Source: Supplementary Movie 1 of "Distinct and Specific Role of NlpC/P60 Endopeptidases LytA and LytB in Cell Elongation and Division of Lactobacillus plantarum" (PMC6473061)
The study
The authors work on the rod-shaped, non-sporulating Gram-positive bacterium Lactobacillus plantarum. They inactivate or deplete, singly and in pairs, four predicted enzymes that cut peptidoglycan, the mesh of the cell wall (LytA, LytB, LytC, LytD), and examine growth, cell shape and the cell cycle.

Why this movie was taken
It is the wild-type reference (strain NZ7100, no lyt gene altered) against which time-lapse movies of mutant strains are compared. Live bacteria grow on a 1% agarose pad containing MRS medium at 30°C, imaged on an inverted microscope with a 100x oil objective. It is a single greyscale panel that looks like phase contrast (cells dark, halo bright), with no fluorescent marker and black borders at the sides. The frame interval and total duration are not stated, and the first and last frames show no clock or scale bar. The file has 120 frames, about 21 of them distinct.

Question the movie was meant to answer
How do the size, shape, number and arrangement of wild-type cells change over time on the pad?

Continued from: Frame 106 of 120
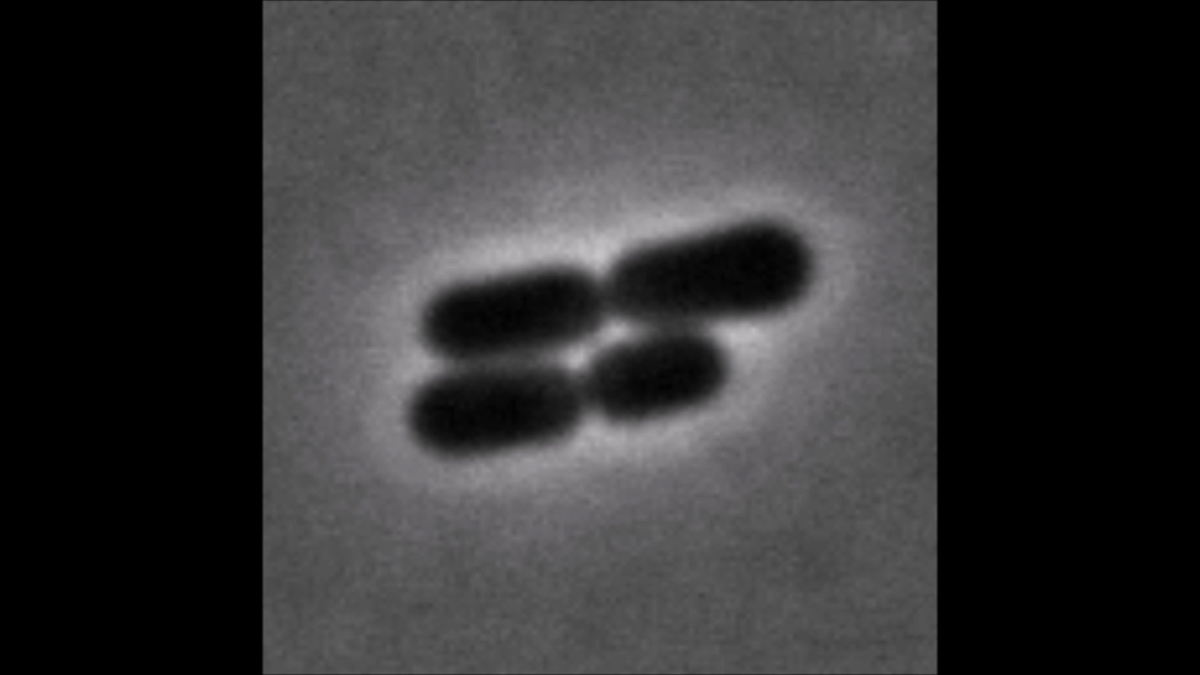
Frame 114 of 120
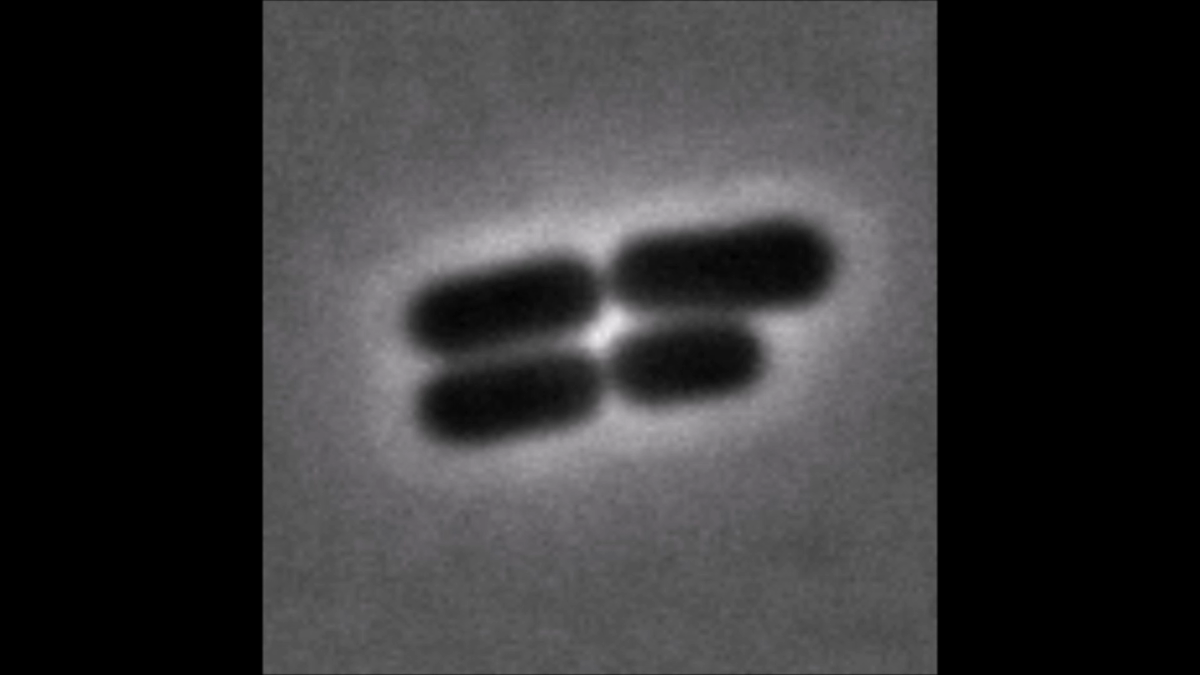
The new sisters are parting, and cell growth goes on. In one imaging step both new junctions change from dark necks to gaps with only a faint grey trace, clearer than the founder's junction was at any time while its daughters lay end to end. Each pair is about a tenth longer end to end, but much of that is this gap opening between rounded poles. The dark bodies themselves gain less: about 3 to 8% in length in the longer pair and about 5% in the outer cell of the shorter pair. The smallest cell gains 2% at most, too little to call elongation from one step. The old-pole cell is still the longer one in each pair, so the size differences persist.

Full separation is now likely, although a thread of uncut wall would be invisible. The cells on either side of each junction also pivot slightly, so these contacts act as flexible hinges or are already free. Meanwhile the two rows keep sliding: the shorter pair moves along the longer until their junctions align and all four new poles surround one gap. Growth against neighbours and agarose probably drives this shift, keeping the cluster compact.

The longest cell has a faint unevenness on its outer flank, but no cell shows a convincing third-round waist.

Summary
A wild-type rod grows by lengthening its peptidoglycan cylinder, and it multiplies by building a septum at midcell and splitting it. In rods generally, wall synthesis and hydrolase cutting must stay balanced in both steps. Here the founder elongated at constant width from frame 1. It showed a shallow waist by frame 31 and a two-sided notch by frame 39, which deepened over the next steps until two daughters could be told apart at about frame 54 and only a thin neck remained at 61. Both daughters were elongating by frame 61 and had slid past each other by frame 76, so their last wall link had probably been cut. They developed waists between frames 84 and 91 and sharp notches by frame 99, and both split at about frame 106. By frame 114 both new junctions had opened widely and total cell length was a little over three times the founder's. No cell visibly lysed or bulged. One full cycle took six to seven imaging steps (about 45 to 52 movie frames), of unknown real duration. The septum, the sites of wall growth and the work of any Lyt enzyme remain invisible in phase contrast.

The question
The movie answers this clearly for one small lineage. Cell number goes from one to two (frame 54) to four (frame 106). Each cell stays a smooth rod with rounded poles, lengthening and then constricting near midcell (frames 39 to 54 and 91 to 106). Width is constant through the first division. Afterwards the new-pole halves look about a tenth to a sixth slimmer, which may be partly an optical effect of close neighbours. Daughters first lie end to end (frames 54 and 61), then side by side (76 to 99), ending as a compact two-row cluster of four rather than a chain (114). The answer is partial on rates and absolute sizes, because interval and scale are missing, and on population variability. Second-round sisters have probably detached, but this is unproven. The movie assigns no role to any Lyt enzyme; earlier work ties LytA to rod shape and Acm2 to final daughter separation in this species (PMC3533731).

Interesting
First, the sisters divided within one imaging step of each other, although their length difference grew from about an eighth at birth (frame 54) to about a quarter (both pairs summed, frame 114). The longer sister added more length, so this pair shows no size correction. Confidence is high for the observation and low for any timer-like mechanism: one pair was seen, and in Bacillus subtilis a timer fits poorly and an adder fits better (PMC6813450). Tracking added length and interdivision time in hundreds of cells, with labelled FtsZ, would test it.

Second, in both pairs the cell carrying the founder's pole was longer (frames 99 to 114). Septum placement or growth may be biased by pole age. Confidence is low, with two divisions. Multigeneration lineages and pulse labelling with fluorescent D-amino acids could distinguish these.

Third, cells kept elongating while they constricted: the founder gained about a third in length between first waist and split (frames 31 to 54), with no slowing. An earlier study of the same wild type reported an elongation arrest during division, with only about 0.2 µm gained (PMC3482227). Pole doming explains part of the difference, and growth conditions may matter. Confidence is high for the lengthening and low for the cause. Labelling new wall at the septum and side wall in timed movies would show where the length is added.

